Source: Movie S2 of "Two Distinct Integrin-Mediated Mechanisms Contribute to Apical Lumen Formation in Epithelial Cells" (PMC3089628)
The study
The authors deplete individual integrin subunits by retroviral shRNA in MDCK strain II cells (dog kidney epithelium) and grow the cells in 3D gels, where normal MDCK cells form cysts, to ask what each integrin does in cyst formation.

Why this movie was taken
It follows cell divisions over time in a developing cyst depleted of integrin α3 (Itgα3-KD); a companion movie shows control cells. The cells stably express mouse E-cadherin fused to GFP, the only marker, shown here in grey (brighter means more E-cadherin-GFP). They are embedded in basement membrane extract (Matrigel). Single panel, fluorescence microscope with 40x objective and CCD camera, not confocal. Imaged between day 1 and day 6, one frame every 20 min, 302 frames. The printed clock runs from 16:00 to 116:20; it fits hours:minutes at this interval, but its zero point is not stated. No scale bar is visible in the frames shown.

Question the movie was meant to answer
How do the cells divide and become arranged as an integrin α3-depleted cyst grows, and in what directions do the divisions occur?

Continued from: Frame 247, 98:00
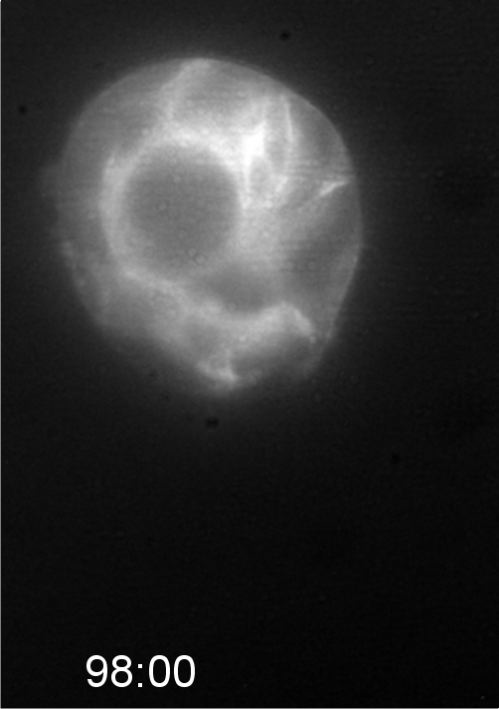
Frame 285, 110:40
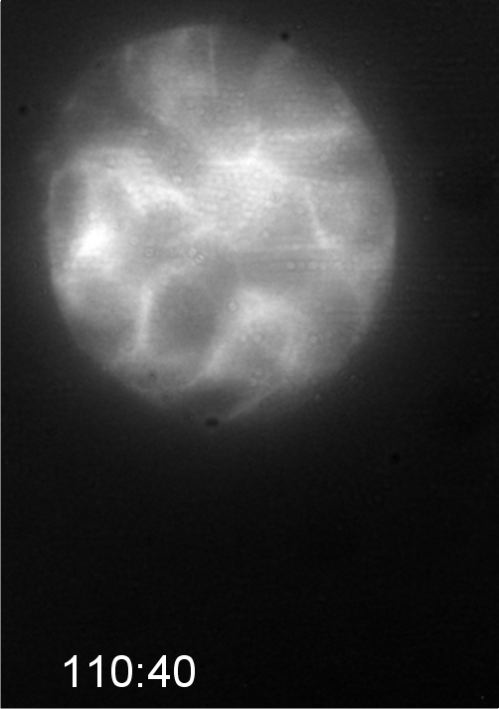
The cells keep rearranging inside one adherent mass, which has grown without keeping the round space of 98:00 in view. That space stays near its full size for about 40 minutes, then shrinks by roughly a third by 100:40 while its rim loses contrast. It is a smaller oval by 102:20 and unrecognisable by 106:20. A round profile close to the left surface at 104:20 could be the same structure displaced or another cell. A cavity that collapsed or left focus would explain this, as would a large rounded cell carried away. Lasting over two hours, it outlives the rounding seen before divisions in the control, so a mitotic cell is the less likely reading.

The uneven lower end is smooth by 100:00, probably drawn in by adhesion and cortical tension. Straight E-cadherin contacts separate cells along the left at 106:20, then give way to a new mosaic by 108:40, so sliding or rotation probably continues, with focus adding to it.

The ball is now roughly 13% wider and about ten cells are distinguishable, consistent with growth and division. Contacts converge on an E-cadherin-rich core, with no single layer around an open lumen evident. No furrow gives a division axis.

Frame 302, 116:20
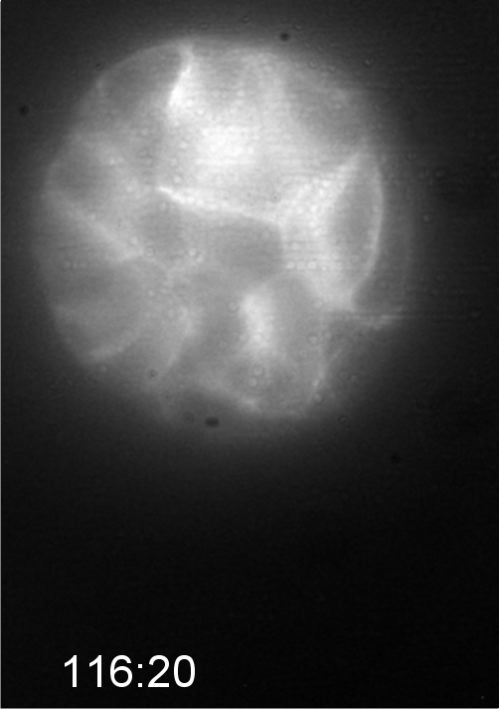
The cells still rearrange within one adherent ball, and by the end of the movie they have not visibly settled into a single layer around an open lumen. E-cadherin-ringed oval cells at the upper and left edges at 111:40 give way within an hour or so to long oblique contacts, so sliding or rotation probably continues, with focus adding to it. Some order lasts longer: a straight contact beneath a bright cell group persists from 113:20 to 116:20 while tilting, as if those neighbours turn together, and a ringed cell right of centre holds its place from about 111:20 to 113:00.

A large, dim, round profile with a partial E-cadherin rim appears in the lower half at 113:20 and is gone by 113:40, when a short bright contact lies across the lower part of its place. Rounding this brief fits a mitotic cell. If the short contact were its new partition, the daughters would lie one above the other relative to the nearby surface, but a tilted rim or a focus change would look the same, so I would not assign an axis.

At 116:20 a lens-shaped cell lies along the right side with a dim cell or lobe outside it, suggesting overlapping layers there. At least ten cells remain distinguishable. In the control cyst at this time, contacts radiate from a central gap to the surface; here they run in all directions. One cyst of each kind cannot prove the cause, but the contrast fits an effect of integrin α3 loss.

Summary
MDCK cells embedded in basement membrane extract normally divide from one founder into a hollow, single-layered cyst, with the apical side set at the first contact between daughters [PMC4822036]. E-cadherin holds neighbours together, while integrins read the matrix and help place the apical side inward. In this Itgα3-depleted structure, adhesion persists throughout. A compact cluster of probably two to four cells (16:00) lengthens and rearranges from about 19:20, travels more than its own diameter in the gel while a control cluster barely moves, becomes notched, then draws back into an oval (25:20–33:00). E-cadherin contacts keep changing pattern afterwards, and the arrangement is hardly recognisable after an hour. Focus changes and stage moves (two of them shared with the control, at 43:20 and 91:00) explain part of this, but a bright cell carried more than half the ball's width (82:40–85:20) shows real turning or sliding. The structure reaches nearly two and a half times its starting diameter, with at least ten cells distinguishable by 116:20, so growth is well supported. Rounded, E-cadherin-rimmed profiles come and go. The largest opens within an hour by 98:00 and then shrinks, and none becomes a lasting lumen.

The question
The arrangement is answered better than the division directions. The cells form an adherent mass that never settles into one layer: contacts run at mixed angles and cross the middle throughout. In the control cyst on the same clock, contacts point radially around a central gap, clearly from about 56:00, and still do so at the end. Control divisions can also be read in the same kind of image. A wall cell rounds up, a furrow cuts in, and a new radial contact separates two daughters lying side by side in the wall (63:40–64:20 and 87:20–88:20). No such sequence could be followed here. Candidates at 49:20, 73:00–73:20, 85:40 and 113:20 lack a visible furrow and matched daughters, because cells move through the focal plane too fast, so division directions remain unmeasured. Misoriented division would produce this arrangement, but so would later sliding or failed polarisation. The contrast fits an effect of integrin α3 loss, though it rests on one cyst of each kind.

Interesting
1. The cells rearrange while staying attached, and their contacts turn over faster than the control's. Collective rotation is common in forming epithelial acini [PMC12714399], so this could be ordinary motion in a mass without a wall to order it, or sliding of cells poorly anchored to laminin. I am confident of the motion, but unsure whether it is rotation. Confocal tracking of nuclei and gel-bound beads, with controls and myosin inhibition, would test it.

2. The E-cadherin-ringed profiles could be mitotic cells, vacuoles or unstable cavities. Those at 35:40–38:00 and 98:00–100:40 outlast the rounding of dividing control cells, while the one at 113:20 is brief enough to be mitotic. Their presence is clear and their identity is not. Live histone and apical podocalyxin markers, with a fluid-phase dye, would separate these.

3. A body attached at the left edge (from 90:00, several-lobed by 92:00) could be a bleb or a cell fragment leaving on the basal side. I am confident it is attached, but its nature is a guess. Caspase, membrane and DNA reporters would tell.

